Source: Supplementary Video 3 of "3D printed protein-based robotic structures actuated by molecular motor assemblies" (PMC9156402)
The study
The authors 3D print micrometre-scale structures from a protein hydrogel (bovine serum albumin) and coat them with a reconstituted network of actin filaments and myosin II filaments from rabbit skeletal muscle. It is a cell-free system. They study how the motor network acts on the soft structures.

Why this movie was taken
It tests the response of V-shaped units, two arms meeting at a round joint, to changes of ATP concentration (0.5 mM and 4 mM), made by manual pipetting and washing; on-screen text marks a solution change. Red is fluorescence of the hydrogel itself; actin and myosin are not shown. Left panel: top plane, where each V unit appears as a pair of dots (its two arm tips). Right panel: 3D view of the array. Units are arranged by printing laser power (50 to 25 mW, left to right) and scan speed (labelled 5 k to 30 k µm/s, bottom to top), settings that change hydrogel stiffness. Confocal imaging; printed clock 0 to 34 min; scale bars 50 µm.

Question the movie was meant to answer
How do the shape and arm-tip spacing of the V units behave as ATP concentration is changed, and does this depend on printing settings?

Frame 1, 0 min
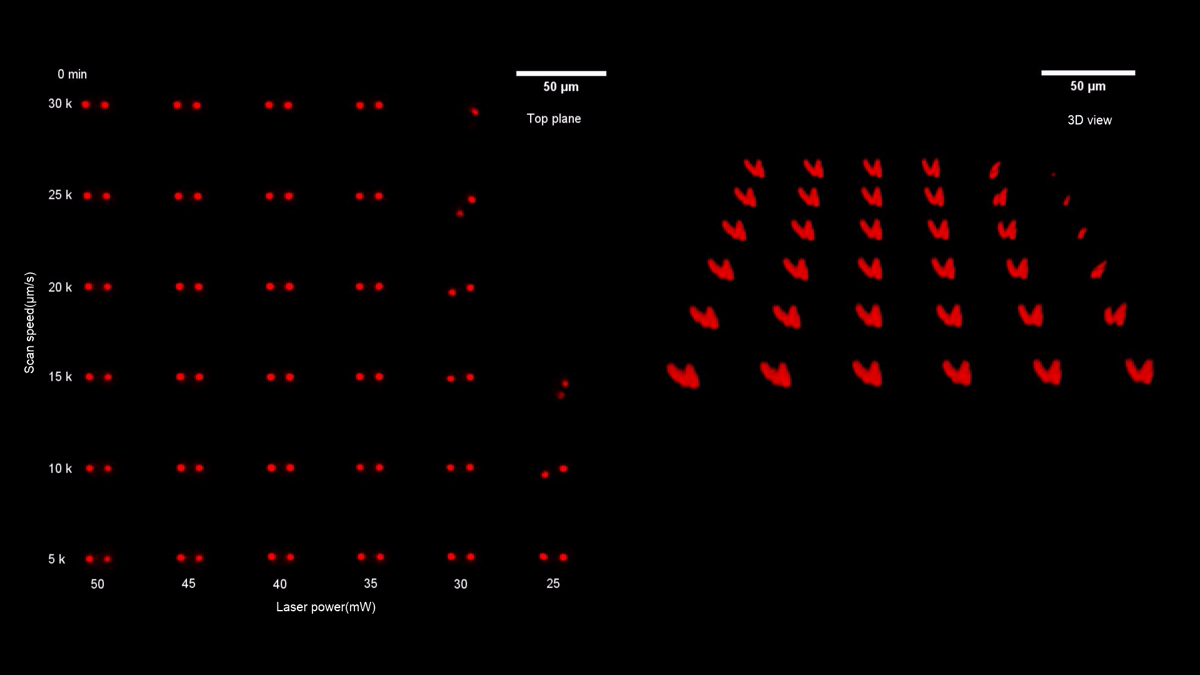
The system is a cell-free contractile machine: soft V-shaped units of cross-linked albumin, wrapped in actin filaments and skeletal-muscle myosin II filaments. Myosin heads hydrolyse ATP to pull on actin, and a tensed network could draw the two arms together about their joint while the gel's elasticity resists. ATP has two roles, since it fuels the stroke and also releases each head from actin. In other actomyosin networks, low ATP leaves heads attached longer, which favours cross-linking and sustained tension, whereas high ATP speeds detachment. Switching between 0.5 and 4 mM should test whether that balance sets arm spacing, and the printing grid tests how gel stiffness limits the response.

At 0 min, every unit printed at 35–50 mW stands open, its arm tips about 10 µm apart and nearly identical across scan speeds, so no stiffness-dependent closure is evident there. The weakest gels already fail to hold the design: at 30 mW the tips become misaligned as scan speed rises, and at 25 mW no tips reach the top plane from 20 k upward, with only small remnants in 3D. Under-cross-linking probably makes these units sag or collapse, though coat tension or washing could contribute. Actin and myosin are not shown, so motor activity must be inferred from arm movement.

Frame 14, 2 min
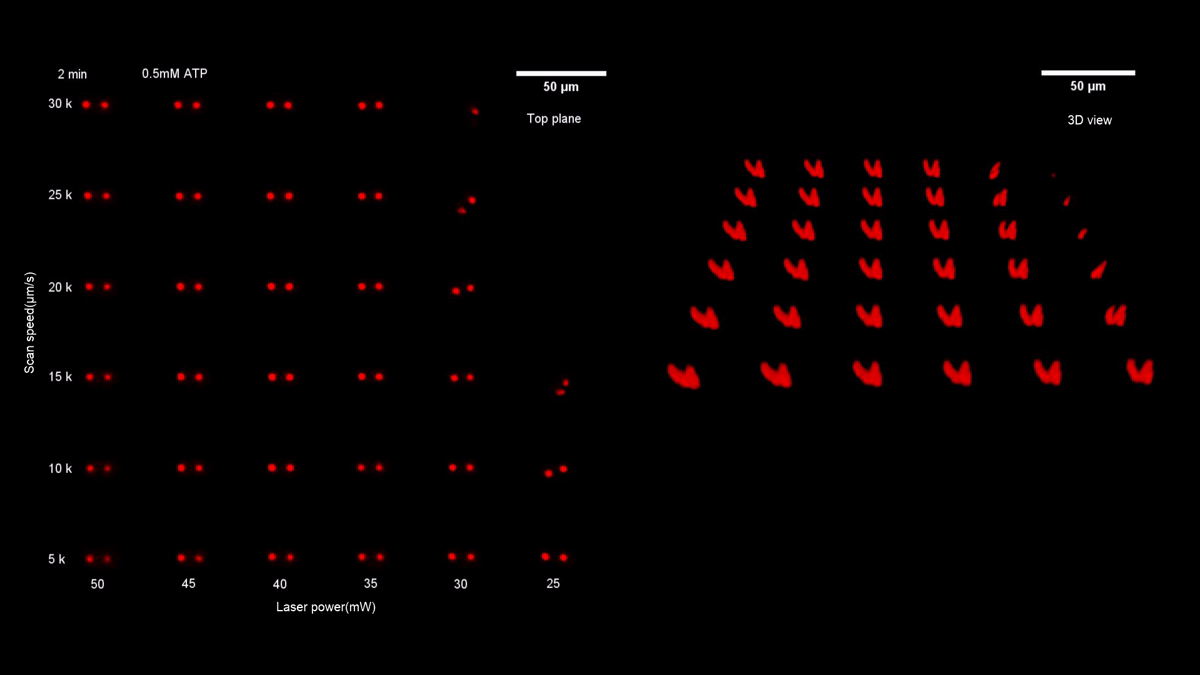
The V units begin to close with the addition of 0.5 mM ATP, and the softer gels yield most. At 30 mW and 20 k the tips go from roughly 10 to 8 µm apart, with one arm doing most of the bending, and the neighbouring unit at 15 k and the 25 mW unit at 10 k narrow in the same way. At 35–40 mW the gap shrinks by only about a tenth or less, and at 45–50 mW the change is barely measurable. This grading fits fuelled myosin pulling actin across the joint until the gel's elastic resistance balances the tension.

A drag of fluid from pipetting should not favour inward bending, although buffer-driven gel shrinkage remains possible. The stiffest units' tips dim mainly on one side, probably because they tilt or drift out of the imaged plane, so their small narrowing is uncertain. The weakest collapsed units show no recovery.

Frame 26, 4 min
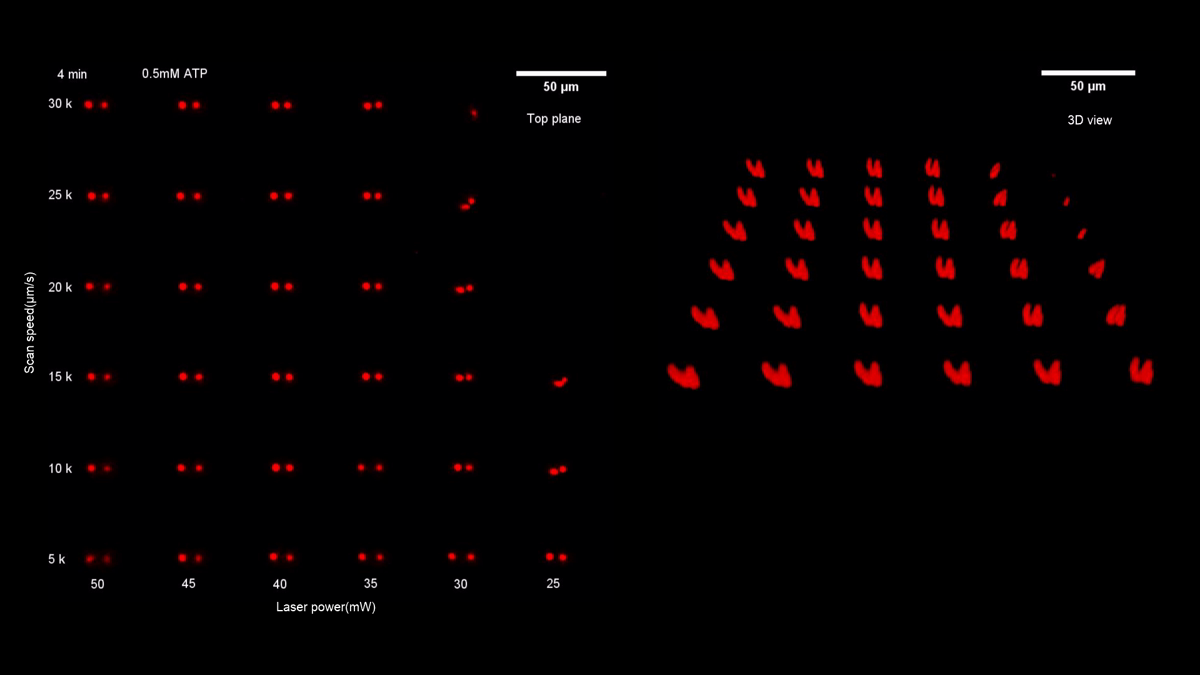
Contraction under 0.5 mM ATP now spreads into stiffer gels, as the actomyosin coat overcomes the elastic resistance of more V units. At 35–40 mW and 15–30 k, tip gaps fall from about 10.5 to 6–8 µm, and the fast-scanned 45–50 mW units narrow less, to about 7.7–9.4 µm. The softest intact units go further: the 30 mW, 20 k tips are about 5 µm apart, and those at 25 mW and 15 k now touch. So at 2 min the stiffer units were late rather than immune, although the grading with laser power persists.

Most closure comes from the same arm bending inward while its partner barely moves, suggesting a built-in asymmetry in the printed arms or coat.

Stiffness does not predict everything. Units at 35 mW, 10 k and 30 mW, 5 k stay open while the 40 mW, 10 k unit closes, probably because myosin coverage or the onset of contraction varies locally. Such patchiness argues against uniform, buffer-driven shrinkage. The collapsed 25 mW units at 20 k and above show no clear change.

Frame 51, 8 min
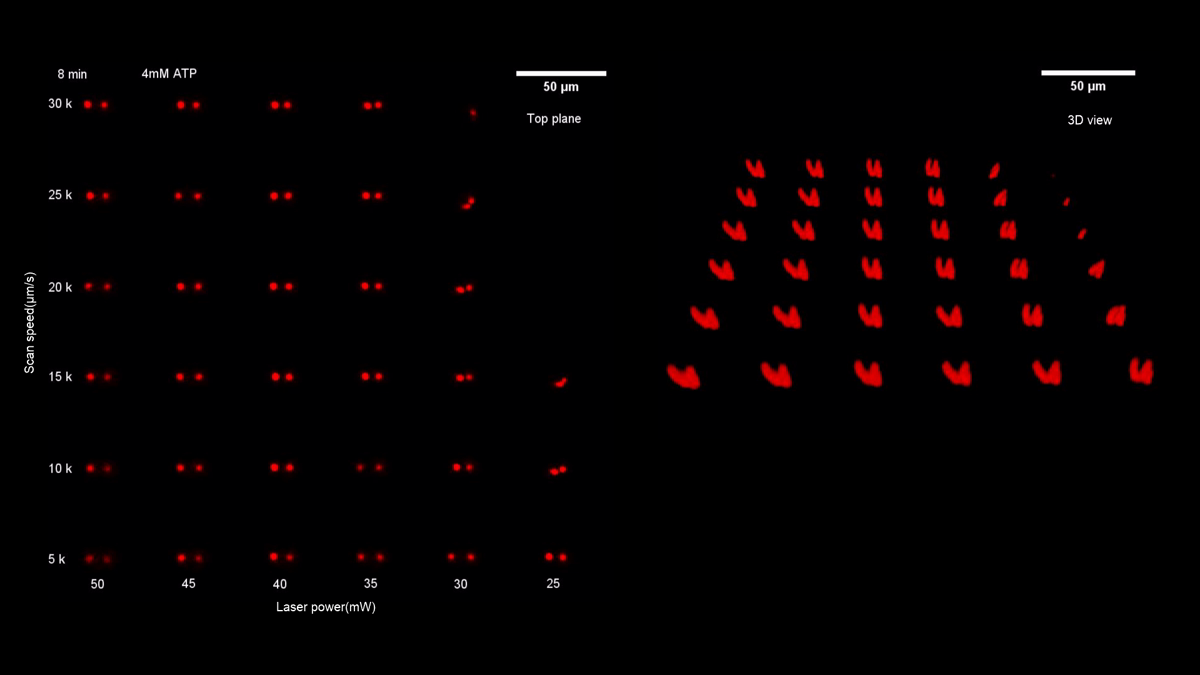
The contracting coat tightens further under 0.5 mM ATP and then loses part of its hold once 4 mM ATP is present. At 35–40 mW and 15–25 k, tip gaps shrink to roughly 5.5–7 µm by 6 min, then widen to about 7–8.5 µm at 8 min as the arm that had bent inward swings back. Several fast-scanned 45–50 mW units do the same, closing to about 7–8 µm and reopening by 1.5–2 µm. The albumin gel probably supplies the opening force: more ATP detaches myosin heads faster, tension falls and stored elastic energy recoils the arm. In motility assays on skeletal heavy meromyosin, raising ATP from 0.1 to 2 mM likewise let most actin filaments drift off the surface (PMC4995457), though at lower concentrations than here. Fluid exchange could also have loosened the coat.

Release is incomplete and uneven. Soft units whose tips had come within about 4–4.5 µm, such as 30 mW at 15–20 k, reopen by 1 µm or less, perhaps because the gel recoils weakly or the tips stick. Softness alone does not hold them, since the 30 mW, 10 k unit reopens from 5 to 7 µm. At 45 mW, the 15 k and 25 k units had already sprung open at 6 min, before the label changed, suggesting that local coat rupture or slippage can also free a stiff arm.

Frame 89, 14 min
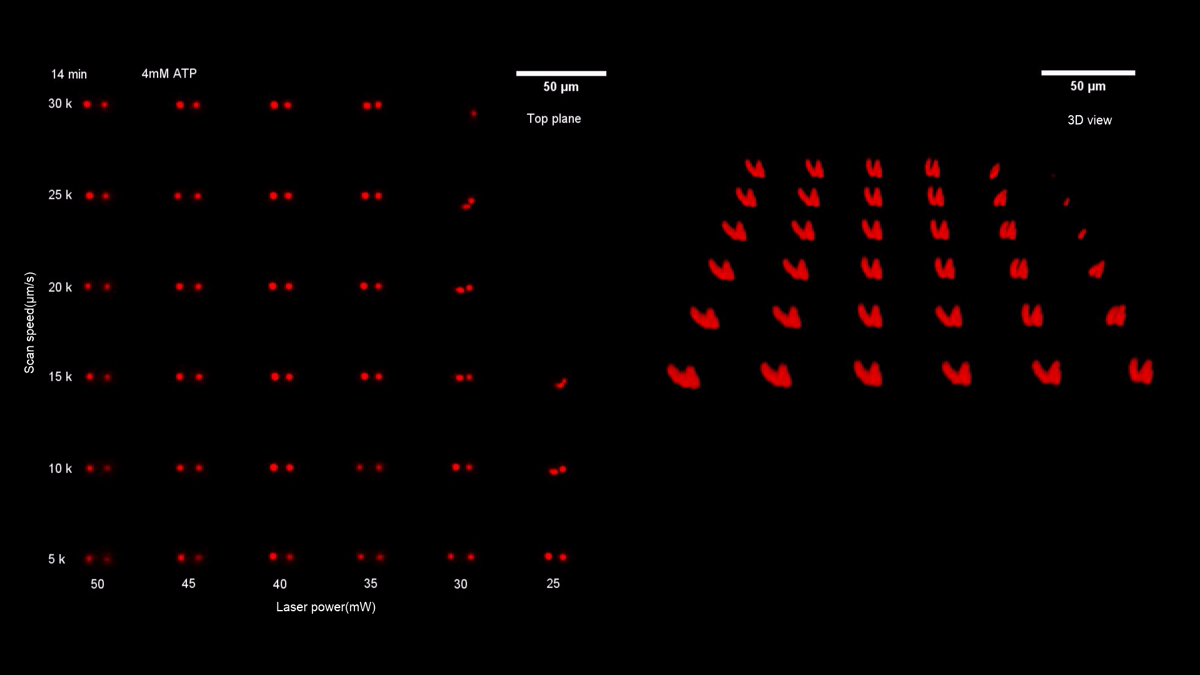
The V units hold their partly reopened shape through these six minutes in 4 mM ATP. Tip gaps at 35–40 mW and 15–25 k sit at about 7.3–9.2 µm, the 30 mW, 20 k unit stays near 5 µm, and the 25 mW, 15 k tips still touch. Tips across the array drift apart by a further 0.4 µm or so, but units that never closed widen almost as much, so little of this looks like further loss of tension; slight gel swelling or a change of imaged plane would do. The reopening seen by 8 min was therefore mostly a fast step to a plateau.

Two things could hold the arms here. Myosin may still be cycling, with a weaker pull that balances the bent gel. Alternatively, the coat may have stopped generating force and remain as a passive, cross-linked sleeve, or the gel may have deformed permanently. Arm position alone cannot separate these. The absence of renewed closure gives no sign that ATP is running down enough to restore tension, and the near-absence of further opening argues against extensive elastic creep or continuing loss of the coat.

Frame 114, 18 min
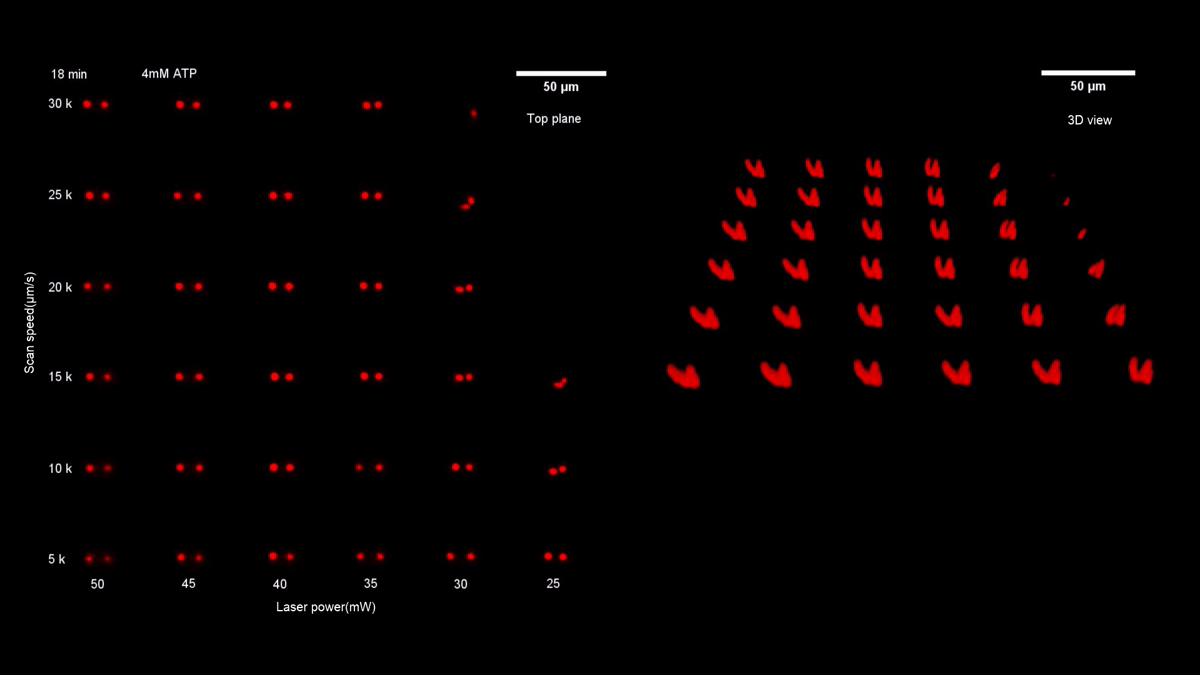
The V units still hold their partly open shape, now about ten minutes after the reopening in 4 mM ATP. Tip gaps at 35–40 mW and 15–25 k remain about 7.5–9.3 µm, the 30 mW, 20 k unit stays at 5–5.5 µm, and the 25 mW, 15 k tips still touch. The stiffer units' tips look brighter with almost no change of spacing, most likely a small focus shift rather than arm movement.

A hold this long fits a steady mechanical balance, with the bent albumin arms pushing outward against whatever tension or passive cross-linking remains in the coat. Myosin bound to the gels is probably sparse relative to the bath, so ATP should not fall quickly, consistent with the lack of re-tightening. The hold still cannot distinguish cycling motors from an inactive sleeve. Returning to 0.5 mM ATP would help: renewed closure would favour motors that remain functional, whereas no response would favour a spent coat or a permanently deformed gel.

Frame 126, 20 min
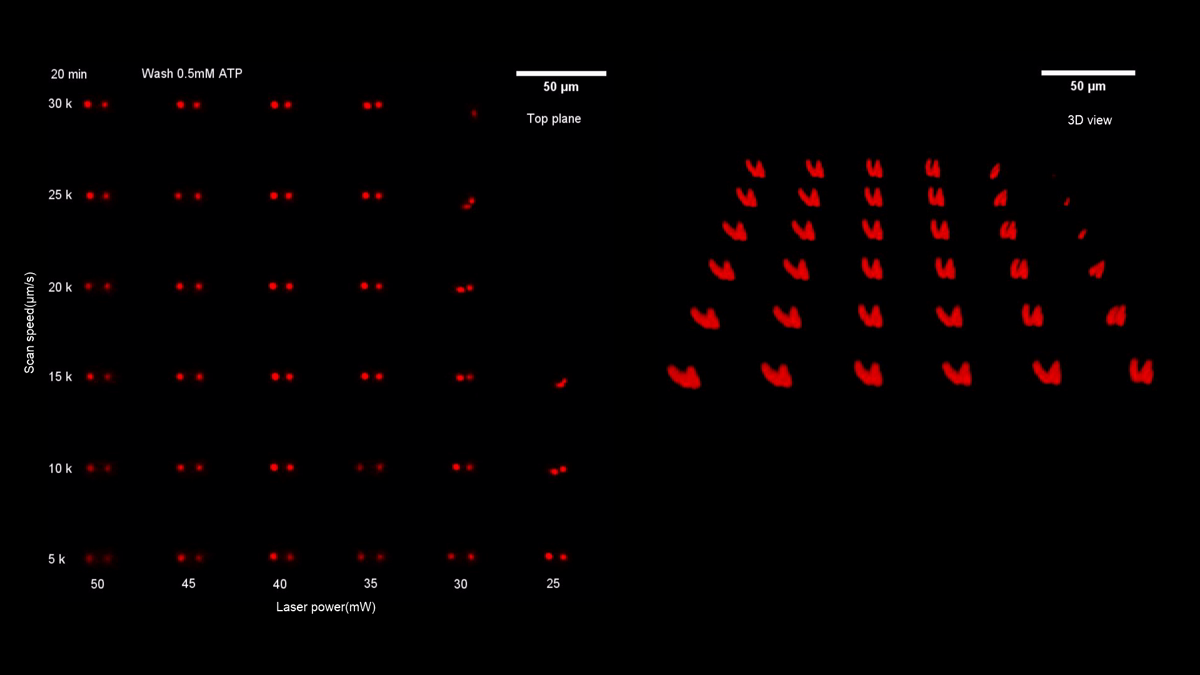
The V units show no re-closure yet as the bath is washed to 0.5 mM ATP. Tip gaps at 35–40 mW and 15–20 k stay near 8–9 µm, the 30 mW, 20 k unit stays near 5 µm, and the 25 mW, 15 k tips still touch. Many tips dim, mostly in the slow-scanned rows, and gaps read about 0.3 µm smaller across the array, including in units that never closed, so this is probably a focus shift caused by the wash.

The wash moving no arm measurably is informative: fluid exchange does not by itself bend or free these units now, which modestly weakens washing as the cause of the reopening at 8 min.

It is too early to call the coat spent. In the first 0.5 mM ATP step, the stiffer gels closed mainly between 2 and 4 min, and leftover 4 mM ATP may still be mixing out of the bath. If motors remain competent, the 30–40 mW arms should bend inward over the next few minutes.

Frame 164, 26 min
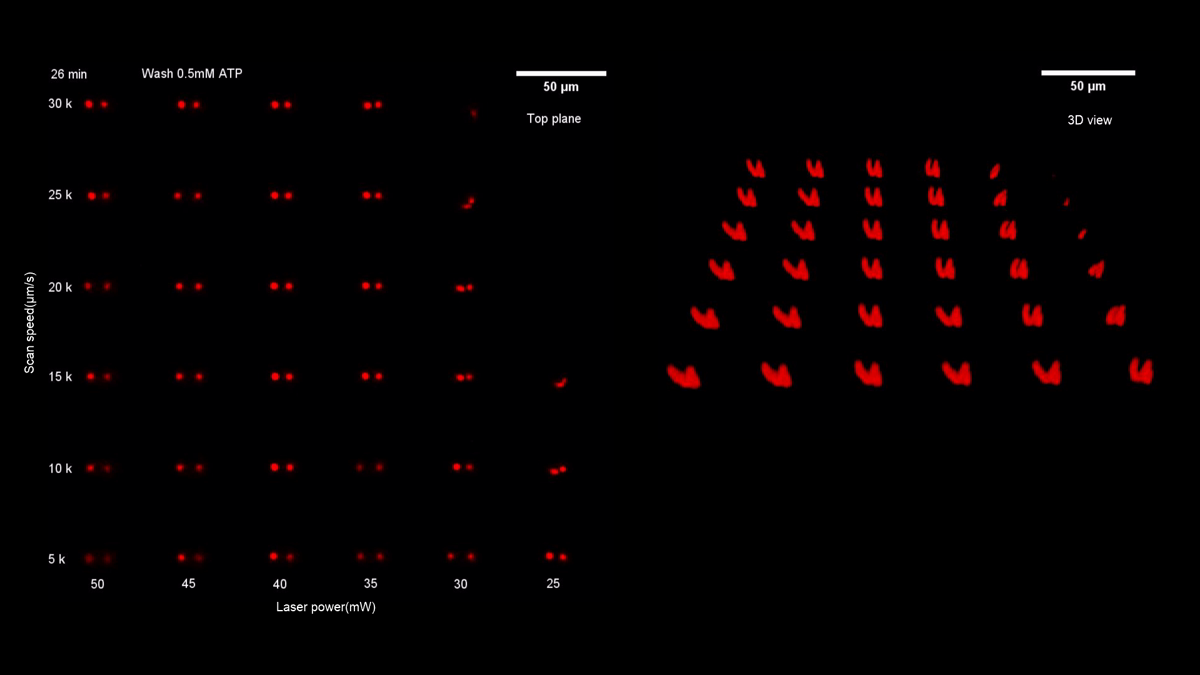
The coat tightens again in 0.5 mM ATP, so the V units that had relaxed in 4 mM ATP start to re-close. Since 20 min the 50 mW, 25 k tips have moved from about 9 to 7.8 µm, 50 mW, 30 k from 9.5 to 8.4, 40 mW, 20 k from 9.3 to 8.1, and 35 mW, 20 k from 8.0 to 7.4. The arm that did most of the first bending again does nearly all of it. Units that never closed, such as 35 mW, 10 k and 30 mW, 5 k, do not narrow over the same minutes, and tip brightness is steady, so a focus change is an unlikely cause.

This is what motors that remain functional would do: less ATP probably keeps myosin heads attached longer, so tension climbs back against the gel. It also makes a wholly passive sleeve or a permanently set gel a poor account of these units. The response is weaker and slower than the first, about 1 µm in six minutes where many arms had first bent 2–3 µm between 2 and 4 min. Slow removal of 4 mM ATP, or a coat partly torn or compacted by the first contraction, could explain that.

Not every unit responds. The 45 mW, 15–25 k units that had sprung open stay open, which fits a lost coat attachment, and the 30 mW, 20 k tips stay near 5 µm with little room left to close.

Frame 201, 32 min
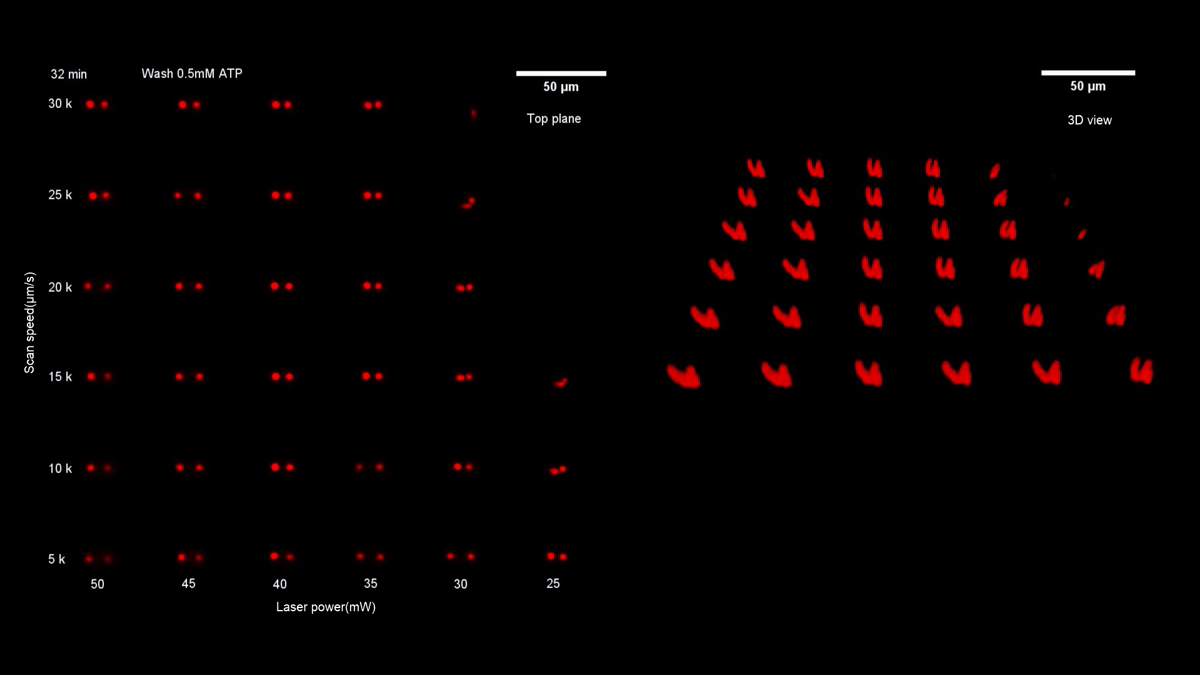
The coat keeps tightening slowly about twelve minutes into the second 0.5 mM ATP step, and the V units close a little more. Since 26 min the 35 mW, 20 k tips have gone from about 7.4 to 6.2 µm, 50 mW, 25 k from 7.8 to 7.0, 25 mW, 5 k from 7.6 to 6.7, and 30 mW, 10 k from 7.1 to 6.5. Other units have levelled off, such as 40 mW, 20 k at 8.1 µm. The 30 mW, 20 k tips stay near 5 µm, and the 25 mW, 15 k tips still touch.

ATP trapped in a thin coat should diffuse out within seconds, so a creep over minutes more likely reflects slow exchange of the bath or slow rearrangement of the actin and myosin filaments as they pull. Units that never closed show no inward movement, which argues against uniform gel shrinkage.

The shapes do not follow stiffness alone. The 50 mW, 25–30 k units are narrowed to 7–8 µm, whereas softer units at 35 mW, 10 k and 30 mW, 5 k stand open at about 11 µm. Patchy coat attachment could explain this, but actin and myosin would have to be imaged to test it.

